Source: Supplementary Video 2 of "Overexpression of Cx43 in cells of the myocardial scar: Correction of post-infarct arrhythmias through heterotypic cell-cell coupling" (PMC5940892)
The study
The authors make a cryoinjury in the left ventricular wall of adult female CD1 mice. 2-3 days later they inject lentivirus into the lesion, carrying either the gap-junction protein connexin 43 plus EGFP (lvCx43) or EGFP alone (lvEGFP, control). They then test how the heart conducts electrical activity and how vulnerable it is to ventricular tachycardia.

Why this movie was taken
It is the lvCx43 heart, the counterpart of Supplementary Video 1 (lvEGFP). The heart is removed, perfused on a Langendorff apparatus 12-14 days after injury and loaded with the voltage-sensitive dye di-4-ANEPPS, which reports membrane potential. A CMOS camera (100 × 100 pixels, 1,000 frames per second) views the anterolateral surface, including lesion, border zone and uninjured myocardium. The control heart is paced from the base at 300 ms intervals, then given a 200 ms extrastimulus; an extrastimulus is also used here, but its intervals are not restated. Single grey-scale panel. No clock, scale bar or labels in the frames supplied; the time per movie frame and the position of the lesion are not given. Methods quote about 70-100 µm per camera pixel.

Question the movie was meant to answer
How does electrical activation spread over the surface of an injured, lvCx43-injected heart during pacing and after an extrastimulus?

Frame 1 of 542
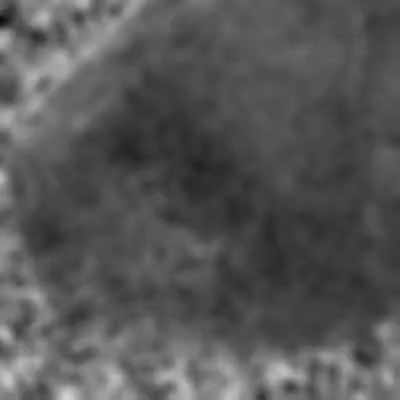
The mouse ventricle is a sheet of electrically coupled cardiomyocytes, and here most of its surface is probably at rest between beats: the myocardium is almost evenly dark, with no front dividing active from inactive tissue. I am assuming that bright will mean depolarised, which the first paced beat should test. The mottled surroundings are probably normalised noise from outside the heart, and the mild unevenness within it could be noise or residual repolarisation, so I would not read it as scar.

Normally, a paced myocyte opens its sodium channels, and current passes through gap junctions, mainly connexin 43 in ventricle, to bring the next cell to threshold. di-4-ANEPPS in the membranes reports this voltage change. Mouse action potentials are brief, so the tissue should recover well before the next regular stimulus.

The cryoinjury killed myocytes in part of this wall. By 12-14 days, fibroblasts and other non-myocytes normally fill such a lesion; they are poorly coupled and cannot fire for themselves, so waves tend to slow, detour or block there. Cells transduced with connexin 43 might carry current passively across it. Pacing, then a premature stimulus reaching less recovered tissue, will probe this. The lesion cannot be located from this resting frame.

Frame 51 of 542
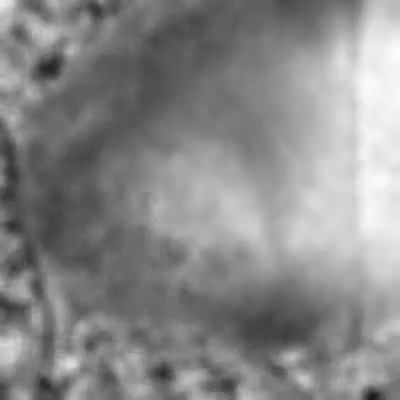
The first visible beat is now spreading through the ventricle. The myocardium stays near rest until at least frame 43, then depolarises over much of its surface by frame 51, which supports reading bright as depolarised. The signal is strongest at the edge opposite the rounded, apex-like tip. That edge is probably toward the base, as expected if this heart is also paced there, though the stimulus itself is not visible.

Sodium current is probably driving each myocyte's upstroke, with gap junctions passing current onward. The front is uneven: a mid-wall patch is already partly depolarised, a less active strip partly separates it from the basal side, and the apical and lateral margins lag. The patch could be a breakthrough from Purkinje fibres or deeper muscle, or an extension of the surface wave around slower tissue. The strip might be border zone, but fibre direction or weaker signal could also explain it, so neither the lesion nor a connexin 43 effect can be identified yet.

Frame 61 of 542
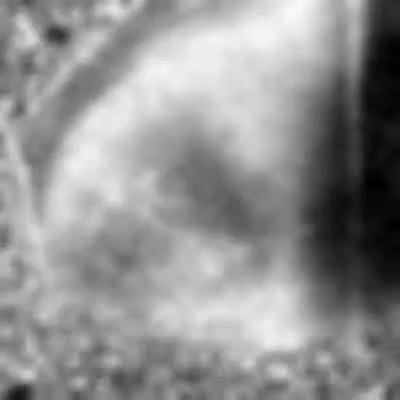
The ventricle completes its activation, and repolarisation follows from the base. By about frame 56 depolarisation has merged the basal and mid-wall regions and filled the strip between them, so that strip activated late rather than blocked, and a weak signal there is now less likely. The wave then reaches most of the apical and lateral margins.

The base, active first, starts losing signal by frames 53-54, and this spreads apically. The mid-wall patch darkens separately from about frame 58, while later-activated margins stay depolarised. Recovery thus broadly follows activation order, as expected where mouse myocytes use fast potassium currents to repolarise. The base becomes darker than its resting surroundings, so motion or signal processing may exaggerate its recovery.

A zone near the apex on one side stays intermediate while its neighbours peak. It might be lesion or border zone, with slow or weak activation, but poor dye signal would look similar; one beat cannot show a connexin 43 effect.

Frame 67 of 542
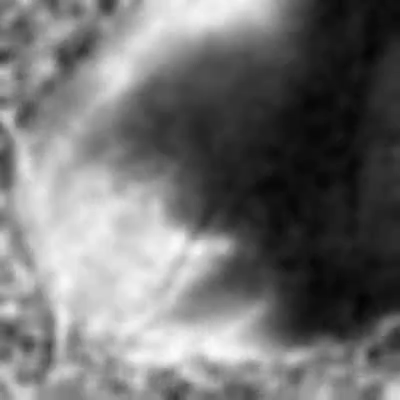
Repolarisation now sweeps most of the wall, while the apical zone that lagged at frame 61 is still gaining signal. The recovered base and mid-wall patch darken and merge across the late-activated strip by about frame 66, as expected if potassium currents return these myocytes to rest roughly in the order they fired. The apical zone instead fills in gradually from about frame 62 and is nearly uniformly bright by frame 67.

That late rise makes simple dye loss, which I suggested earlier, less likely. Slow activation through injured or border-zone tissue could explain it, perhaps with current passing through coupled non-myocytes, but this movie cannot show which cells produce the signal or whether connexin 43 contributes.

Contraction is a serious alternative: the zone's jagged boundary stays almost fixed from frame 64 while a fine, vessel-like line sharpens beside it, and brightness shifts outward along the lateral margin. Wall motion could therefore mimic prolonged depolarisation in both places.

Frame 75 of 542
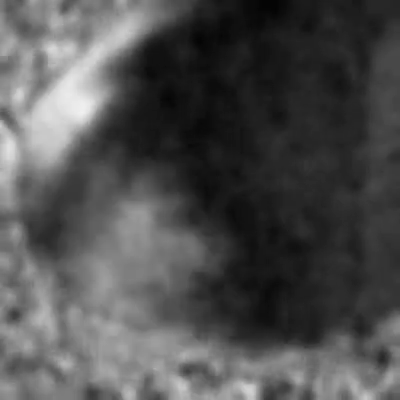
The ventricle has almost finished repolarising, and the apical zone that activated late is now also among the last regions to recover. It stays bright until about frame 70, then fades gradually within a nearly fixed outline. Darkening also enters from its lateral, apical side, leaving intermediate signal at frame 75 mainly in its central and base-facing part. A base-to-apex recovery wave alone would not predict that pattern.

The myocytes there may have fired late or have slower potassium-driven repolarisation. Coupled non-myocytes could instead be following their neighbours' voltage passively, giving a slow, low-amplitude signal. Lesion or border zone therefore remains plausible, but neither it nor a connexin 43 effect is established.

The lateral band behaves differently: it brightens steeply from about frame 68 and peaks near 73, about 13 frames after the wall just inside it, then shortens from its basal end. So brief and late a signal could come from a strip of muscle that fires after a delay at its border, or from wall motion at the heart's edge; the frames do not decide. The base is lightening slightly again, as expected if its excess darkness was partly motion or processing.

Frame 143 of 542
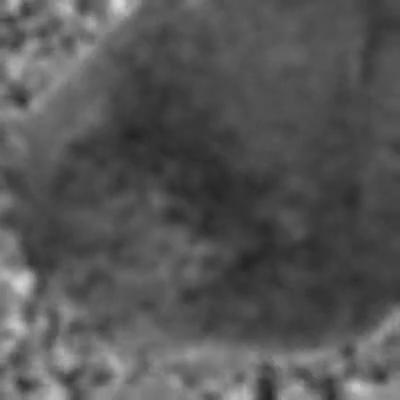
The ventricle is back at rest and stays quiet, so this interval is diastole. By frame 86 the apical zone and lateral margin have lost their remaining bright signal, completing repolarisation, and no new front appears in the sampled frames through 143. The late zone therefore did not visibly re-excite its recovered neighbours, which is what a re-entrant beat would require. During such a pause, myocyte sodium channels normally recover from inactivation, ready for the next stimulus.

The whole wall first falls below its later level, then lightens, basal side ahead of apical, and largely settles by about frame 109. Mechanical relaxation or signal processing probably explains this better than a second, slow depolarisation. Fine streaks in the apical zone and along the lateral margin around frame 98 support some wall movement.

A darker mid-wall band and a more mottled apical zone persist. The mottling could reflect weaker signal from injured tissue, but resting contrast cannot identify lesion or a connexin 43 effect.

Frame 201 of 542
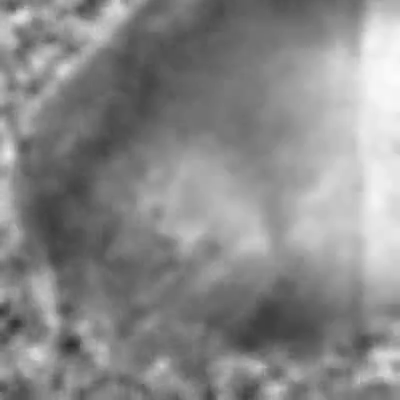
The ventricle stays in diastole through at least frame 191, then fires its second beat, which is well under way by frame 201. No front appears during the pause, only flickering mottling, so there is no sign of spontaneous or re-entrant activity.

The new beat closely repeats the stage seen at frame 51: the base is most depolarised, a separate mid-wall patch is active, a weaker strip partly divides them, and the apical and lateral margins lag. That repetition points to a stable route, probably set by the pacing site, fibre architecture and coupling. It still fits either Purkinje or deep breakthrough, or surface spread around slow tissue. The roughly 150-frame spacing suggests a regular stimulus, about 2 ms per frame if the 300 ms control interval applies.

Part of the dark resting mid-wall band now lies within the active patch, so resting darkness does not mark unexcitable tissue. The abrupt basal step follows a line already faint at rest, so it is probably not conduction block.

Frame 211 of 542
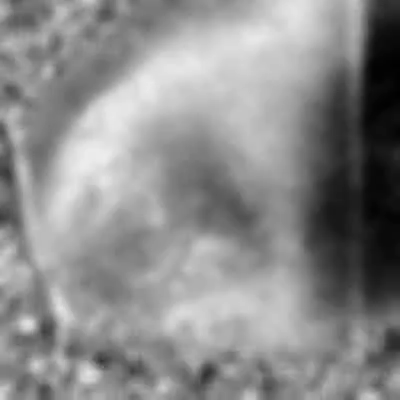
The second beat completes its activation as the first did, with base and mid-wall already repolarising while the outer margins are still depolarised. The mid-wall patch strengthens by frame 204 and joins the basal activity across the late strip by about 206. Depolarisation then reaches the lateral margins. The extreme base loses signal first, from about 203, and the mid-wall patch follows from about 208. Recovery again broadly tracks firing order, so the same route and refractory sequence probably hold from beat to beat.

The patch expands readily on one side but keeps a jagged, nearly fixed edge toward the late apical zone, which remains intermediate at 211. That edge is present by 203, probably before much contraction, so motion alone is a weaker explanation for the lag. Slow or weak activation at a border zone fits, though optical differences remain possible. The sharpening line along the apical margin suggests wall movement from about 204–206. A connexin 43 effect still cannot be identified without the control.

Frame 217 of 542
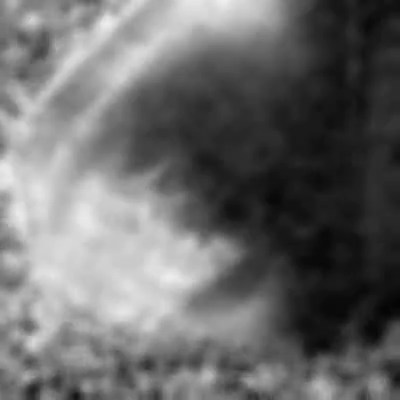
The second beat moves into repolarisation over most of the wall, while the apical zone again depolarises late, or appears to. Mid-wall and basal recovery merge across the late-activated strip by about frame 216, probably as potassium currents restore rest. From about 213 the apical zone gains signal, first beside the apical margin and at its base-facing tip, then across its interior, and it is almost uniformly bright by 217. Current probably enters from several sides, either through slowly conducting surviving myocytes or passively through coupled non-myocytes.

It reaches half its rise about twelve frames after the mid-wall patch, across a narrow jagged boundary. That abrupt step fits a change of tissue, such as lesion against healthy muscle, better than a smooth gradient in recovery. Repetition makes noise unlikely, but contraction also recurs each beat: the lateral margin narrows into parallel lines reaching outward, so motion may add to the late signal. A dark wedge now separates the zone from the opposite margin, which is recovering from its basal end.

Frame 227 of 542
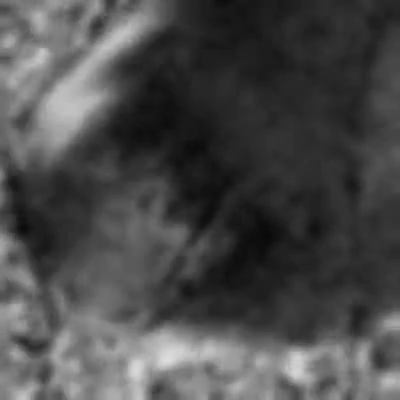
The second beat finishes repolarising over nearly the whole wall, with the apical zone and lateral margin again the last to recover. The apical zone holds its signal until about frame 220, but its side nearest the lateral margin darkens first. Recovery then crosses the interior from there, while the jagged edge facing recovered mid-wall muscle barely moves until about 224. By 227 only a faint, mostly central signal remains. This sequence matches beat one, so potassium-driven recovery probably follows a stable, local order.

The zone appears to lose its signal about as quickly as it gained it, which suggests shifted timing more than a greatly prolonged action potential; passive following by coupled cells remains possible. For several frames it stays depolarised beside recovered myocytes without visibly re-exciting them. Current across the boundary may be too small, or those neighbours still refractory.

The lateral band thickens, then shortens from its basal end, and streaks appear within the wall by 227, so motion still contaminates the late signal.

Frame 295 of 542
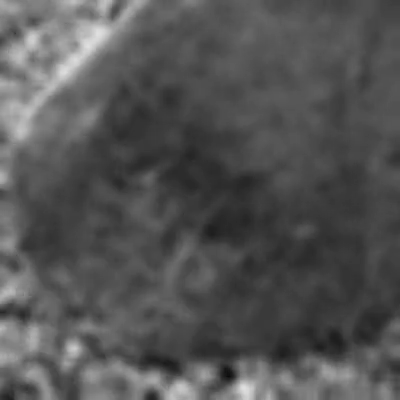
The ventricle finishes its second beat and returns to diastole, with no new activation visible through frame 295. The apical zone and lateral margin have lost their bright late signal by frame 238. The whole wall is then darker than at rest, and lightens with the basal side ahead, largely settling by about 261. This repeats the first beat's slow phase on a similar schedule, supporting relaxation or signal processing tied to each beat. Later flicker at the lateral margin and in the mottled apical zone does not spread like a wave, so the late zone again triggers no visible re-entry.

About 95 frames have passed since the second beat. If one frame is about 2 ms, a 200 ms extrastimulus would be due almost immediately. The myocytes look repolarised everywhere, but sodium channels and calcium handling can recover later than voltage. The late apical zone, last to repolarise, has rested least, though a premature wave may also reach it last.

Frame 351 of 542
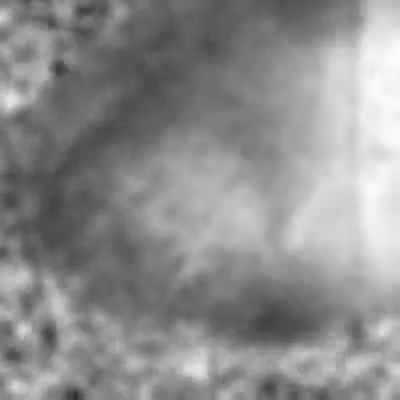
The ventricle rests through at least frame 342, then fires a third beat that covers much of its surface by frame 351. The beat arrives about 150 frames after the second, so it is another regular paced beat; my suggestion at frame 295 that an extrastimulus might be imminent was wrong. At the possible 2 ms per frame, a 200 ms extrastimulus would come about 100 frames after this beat.

The same route recurs: basal myocytes are most depolarised, the mid-wall patch is separately active, and the apical and lateral margins lag. The patch and the basal region face each other across a narrow, less active strip, suggesting two fronts about to meet. That slightly favours a Purkinje or deep breakthrough, though surface spread around the strip remains possible. Three matching beats make a stable baseline for judging whether a premature wave slows, detours or blocks, particularly at the late apical zone.

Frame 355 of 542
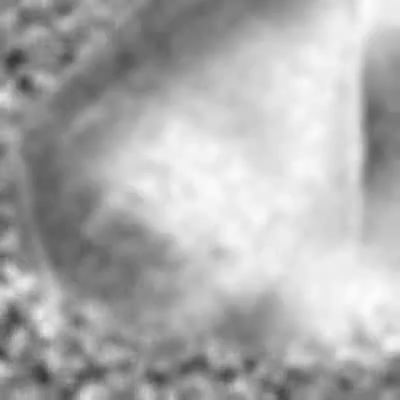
The third beat completes the spread through the mid-wall. Basal and mid-wall fronts meet across the strip between them, which fires about one frame later than the muscle on either side. They join first at the end toward the margin opposite the lateral band, and last toward the lateral band, filling the strip by about frame 355. Brightening from both sides fits two waves colliding and further favours a Purkinje or deep breakthrough feeding the patch, though the patch's lead is small, about 2 ms at 2 ms per frame. Depolarisation also advances along the side margins, reducing the remaining resting tissue there.

The apical zone again stays dim behind a jagged edge while the adjacent myocytes peak, so the delay recurs for a third beat. Slow or weak coupling at a border zone remains plausible.

The extreme base begins losing signal at about frame 352 and has lost about three-quarters of its rise from rest by 355, while tissue just across a straight line is still near its peak. The two sides differ by only about two frames, so potassium-driven recovery in firing order explains most of this, with an anatomical edge, different tissue or early contraction probably sharpening the step.

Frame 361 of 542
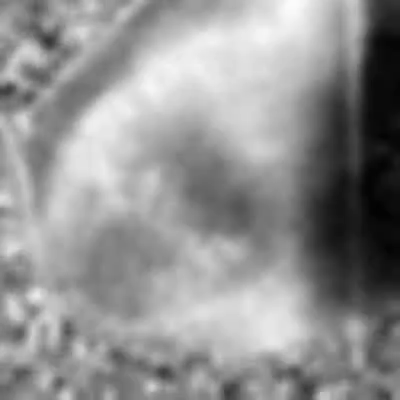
The ventricle moves from completing its third activation into early repolarisation, and the wave appears to wrap around the late apical zone. Myocytes toward the tip and both side margins depolarise, filling the remaining resting wedge by about frame 359. By 361 the zone is a rounded, intermediate island with depolarised tissue along most of its border. That pattern suggests normal muscle conducts around it faster than current enters it, as slow or poorly coupled lesion tissue might produce. Sharpening lines at the apical margin show that motion may already affect this contrast.

Recovery starts at the base and, separately, in the mid-wall patch from about frame 358. The strip where the two fronts met stays brighter between them, as expected if the last cells to fire are also the last to recover, probably through potassium currents.

Basal darkening crosses the straight line from frame 356, so I would now read that line mainly as an optical or anatomical edge rather than a lasting electrical boundary.

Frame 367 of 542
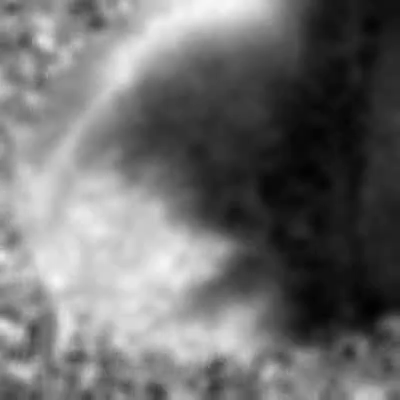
The late apical zone completes its depolarisation while the rest of the wall repolarises, reversing the voltage difference between them. The remaining dim island fades from about frame 362, its edges closing in as its interior brightens, and is nearly gone by 366. This supports my view that current enters from surrounding muscle on several sides. Brightening both inward and in place fits either slow conduction through surviving myocytes or passive charging of coupled non-myocytes.

The zone then stays bright beside mid-wall muscle that is already dark, across an edge fixed from about 363. Purely passive cells should decay as their neighbours recover, unless they discharge slowly, so this slightly favours late-firing myocytes, though motion could also hold the signal up.

Elsewhere, the collision strip recovers by about 365–366, probably through potassium currents, merging basal and mid-wall recovery. A dark wedge again separates the zone from the opposite margin, while the lateral band narrows and shifts outward, consistent with contraction.

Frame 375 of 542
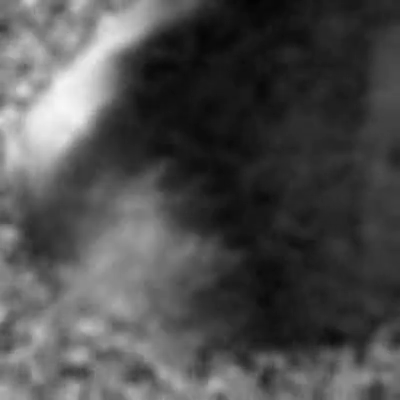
The third beat is nearly fully repolarised, and the late apical zone again recovers last within the wall, probably as potassium currents return its surviving myocytes to rest. The zone stays bright to about frame 371, then fades quickly. Darkening enters from its lateral, apical side, while the wedge and opposite margin recover from the base-facing side, leaving a weak central signal by 375. Its edge toward mid-wall muscle loses contrast more than it moves, so the zone does not visibly re-excite its recovered neighbours. The match to frame 75, exactly 300 frames earlier, shows that recovery is as reproducible as activation before the premature test.

The lateral band separates from this sequence: it brightens from about 368 and peaks near 374, some 13 frames after the wall just inside it peaked and while the apical zone is fading. Its inner border stays almost still, and its signal rises as steeply as an action potential elsewhere. A strip of muscle reached late across that border could do this, but so could contraction at the heart's curved edge, and the regular beats cannot separate them. A fine streak along the zone's border shows that motion may also shape the zone's fading signal.

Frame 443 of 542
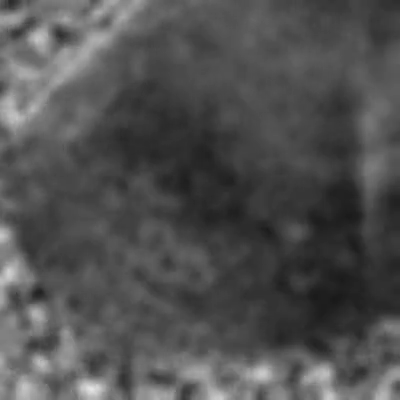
The ventricle completes its third recovery, rests in diastole, and may just be starting the premature beat at frame 443. The late apical zone and lateral band have lost their bright signal by frame 386. The wall's excess darkness then lifts from the basal side and largely settles by about 409, as after earlier beats. No wave appears in the sampled frames through 432, so the late zone again triggers no visible re-entry.

At 443 a narrow basal strip beside the straight line is brighter than at 432, while tissue just apical to it is darker. This comes about 100 frames after the third beat began, when a 200 ms extrastimulus would fall at 2 ms per frame. Basal myocytes are therefore probably beginning to depolarise near the pacing site, through sodium channels that may be less fully recovered than before regular beats. The change is small and seen only once, so flicker or motion remains possible; a spreading front would confirm it.

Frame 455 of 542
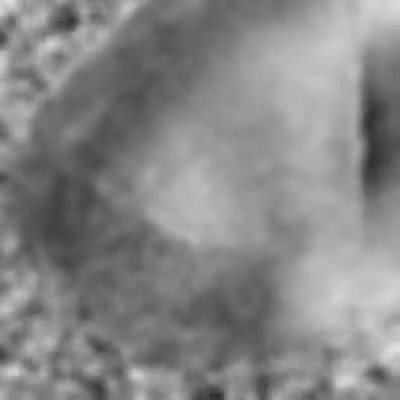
The premature beat has captured the ventricle and is spreading without visible block at the base or mid-wall. The basal brightening I flagged at frame 443 strengthens through 447, crosses the straight line by 449 and advances apically, confirming a true depolarisation. Coming about 100 frames after the third beat, it fits a 200 ms extrastimulus at roughly 2 ms per frame.

The mid-wall patch stands out again by 453, but this time most of it no longer fires ahead of the strip beside it. Activation runs in nearly unbroken order from base to strip to patch, and the patch looks separate mainly because the strip depolarises more weakly, reaching about half its previous signal. The patch fires about two frames later than in beat three. A Purkinje or deep breakthrough may therefore be delayed or missing, letting the surface wave arrive first; that is an inference, since deeper layers are not seen.

Extreme basal signal starts to fall by about 453, so basal timing resembles the third beat, although its peak is about a fifth lower. The late apical zone remains intermediate behind its jagged edge, and the lateral wedge and apical margin lag. Whether that zone activates, slows further or blocks is still undecided, as is any connexin 43 contribution.

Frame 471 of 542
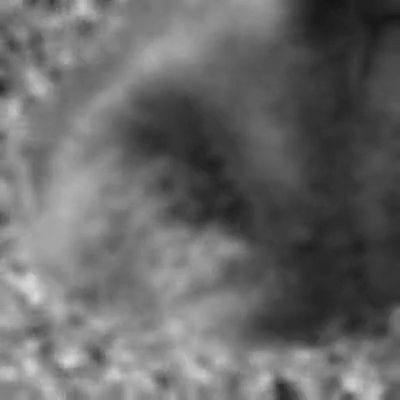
The premature wave spreads through the mid-wall and reaches the late apical zone without visible block, but its delay grows along the way. Mid-wall signal peaks around frames 456–458, then extends along the lateral, apical side. After aligning the starts with beat three, the base keeps time, mid-wall is one or two frames late, the lateral wall about three and the apical margin about six. The zone stays a dim island through 468 and is only partly filled by 471, by which stage in beat three it was almost at its peak. After 200 ms most healthy myocytes should have recovered their sodium channels, so slowly recovering or weakly coupled cells near the injury are the likelier brake, but connexin 43's contribution cannot be isolated.

Depolarisation is also weaker than before, to about two-thirds along the lateral wall and less than half along the opposite margin. Less recovered myocytes could do this, as could weaker contraction adding less to the signal.

Repolarisation sweeps from the base and starts separately mid-wall by about 463; the collision strip lingers faintly at 471. Recovered mid-wall muscle again lies beside the still-filling zone without visible re-excitation so far. Fine lines appearing from 463, inside the zone and along its margins, indicate that contraction still affects its apparent timing.

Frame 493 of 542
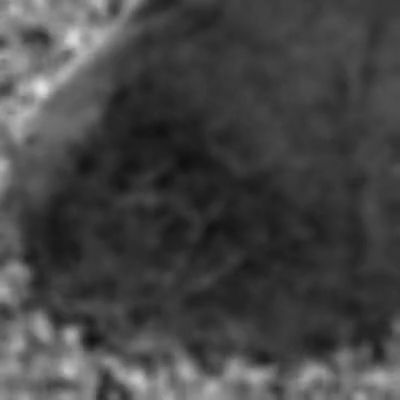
The premature beat finishes activating the late apical zone and then repolarises without visible re-entry. The zone fills to a nearly uniform signal by about frames 477–480, while mid-wall muscle beside it is already recovered. It then recovers from its lateral, apical side and from the opposite margin, leaving a central wedge at 482 that fades through 489 and is gone by 493.

Aligned to beat onset, both filling and recovery come about ten frames later than in beat three, perhaps 20 ms at 2 ms per frame, while mid-wall muscle shifted by only one or two. This suggests mainly delayed activation of partly recovered, weakly coupled tissue rather than a greatly prolonged action potential. It also argues against contraction as the main source of the zone's signal, since contraction should keep step with the bulk of the wall. The zone peaks about 55 ms after mid-wall muscle fired. Uninjured perfused mouse hearts have a refractory period near 45 ms [PMC4774402], so these neighbours may already be excitable, and too little current from the zone is at least as likely a reason for no re-excitation. Without the control, protection by connexin 43 cannot be inferred.

The lateral band, vivid on regular beats, brightens only slightly and late, by about a sixth as much. The premature wave may fail to enter that strip, or a weaker premature contraction may move the edge less. Branching, vessel-like lines cross the zone by 493, so wall motion still contributes.

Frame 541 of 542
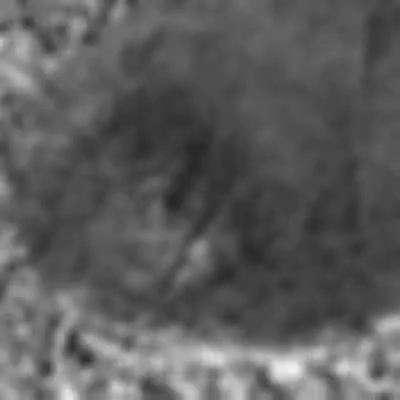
The ventricle returns to diastole after the premature beat, with no further activation through frame 541. Nearly 100 frames have passed since that beat began, perhaps 200 ms. This premature wave took about 40 frames to cross and leave most of the wall, and the regular ones about 30, so a rapid re-entrant rhythm should have shown itself. The late apical zone therefore delayed the premature wave without visibly returning it to recovered muscle, at least after this one extrastimulus.

The wall's excess darkness lifts with the basal side ahead and mostly settles by about 517–525, again fitting mechanical relaxation or signal processing rather than slow depolarisation. By 541 the apical zone is patchily lighter than the mid-wall band, but paired light and dark streaks lie along its border, much as at 501–509, and nothing spreads outward. Movement of a vessel or tissue edge is likelier than spontaneous firing.

This heart shows captured, locally delayed conduction without visible arrhythmia. Whether connexin 43 prevented re-entry requires the control hearts and repeated inductions.

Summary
The ventricle conducts as a coupled sheet: myocyte sodium current drives each upstroke, gap junctions pass current onward, and potassium currents restore rest. It fired three similar beats 150 frames apart (under way by frames 51, 201 and 351). The lvEGFP movie has the same spacing with stated 300 ms pacing, so one frame is very probably 2 ms. Each regular beat began toward the presumed base and appeared in a mid-wall patch about one frame before the strip between them. The two regions merged (about frames 351–355), and the wave then surrounded a late apical zone (361) that peaked at about 369, some 14 frames after the mid-wall patch. Recovery broadly followed firing order, with the apical zone last within the wall (375).

A premature beat began at about frame 443, 200 ms after the third. Its delay grew from none at the base to one or two frames mid-wall, six at the apical margin and about ten in the zone, which peaked at about 480 and repolarised by 493. Its signal was weaker than before, especially in the strip and the margin opposite the lateral band. No further activation followed through 541. The zone could be lesion or border zone, with surviving myocytes, coupled non-myocytes or both carrying current. Contraction may also have shaped late signals.

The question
The movie answers the question partly. During pacing, activation spreads from the base and a mid-wall patch, then around and into a late apical zone (frames 51–67, 201–217, 351–369). The extrastimulus captures and follows the same broad direction (443–480), without the patch's clear lead. It enters the apical zone later, without visible block across the wall, and no re-entry follows through 541.

In the lvEGFP movie the regular wave circles a large central region with little signal above noise, taking roughly 35 frames to reach its far side. The supplement describes that lesion as largely isolated, with spiral waves after the extrastimulus; the supplied file ends before a completed circuit can be seen. It describes the lvCx43 wave as partly entering the infarct zone, with a smaller isolated area and no inducible arrhythmia. This movie fits that contrast, but it does not mark the lesion, and one heart per group cannot prove that connexin 43 caused the difference. The lvEGFP heart also shows about a ten-frame premature delay on the far side of its lesion, so that delay is not particular to connexin 43.

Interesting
First, the mid-wall patch leads its surroundings on the three regular beats (frames 51, 201, 351) but mostly not on the premature one (449–455). A Purkinje or deep-muscle breakthrough that is delayed or lost after a short interval would explain this. My confidence is low to moderate, because the lead is only about 2 ms. Endocardial mapping, or repeating the recording after chemical Purkinje ablation, would test it.

Second, the apical zone first shows a weak shoulder, about two-fifths of its peak, with its neighbours (355–359), then a full, late rise of nearly normal duration. Passive scar in mouse hearts gives smaller, longer signals than the surrounding muscle [PMC4886689], so the shoulder may be passive current, or light scattered from neighbours or deeper muscle. The late rise fits surviving, late-firing myocytes better. It shifts by ten frames on the premature beat while mid-wall muscle shifts by one or two, so contraction alone is unlikely to produce it. Signal size here may be normalised, so confidence is moderate. Blebbistatin, a cardiomyocyte-restricted voltage indicator and histology would test it.

Third, the zone stays bright beside recovered muscle without visibly re-exciting it (367–371, 477–486). On the premature beat it peaks about 55 ms after mid-wall muscle fired, beyond the roughly 45 ms refractory period of uninjured mouse hearts [PMC4774402], which points toward too little current as much as refractory neighbours. Confidence is low, because refractoriness near this injury was not measured. Shorter coupling intervals with local refractory mapping would separate the two.

Fourth, the lateral band lights strongly about 13 frames after adjoining wall on regular beats (374) but barely on the premature one (476). It could be a strip that the premature wave fails to enter, or edge motion that shrinks when contraction is weaker. Confidence is low either way; recording without contraction would tell.

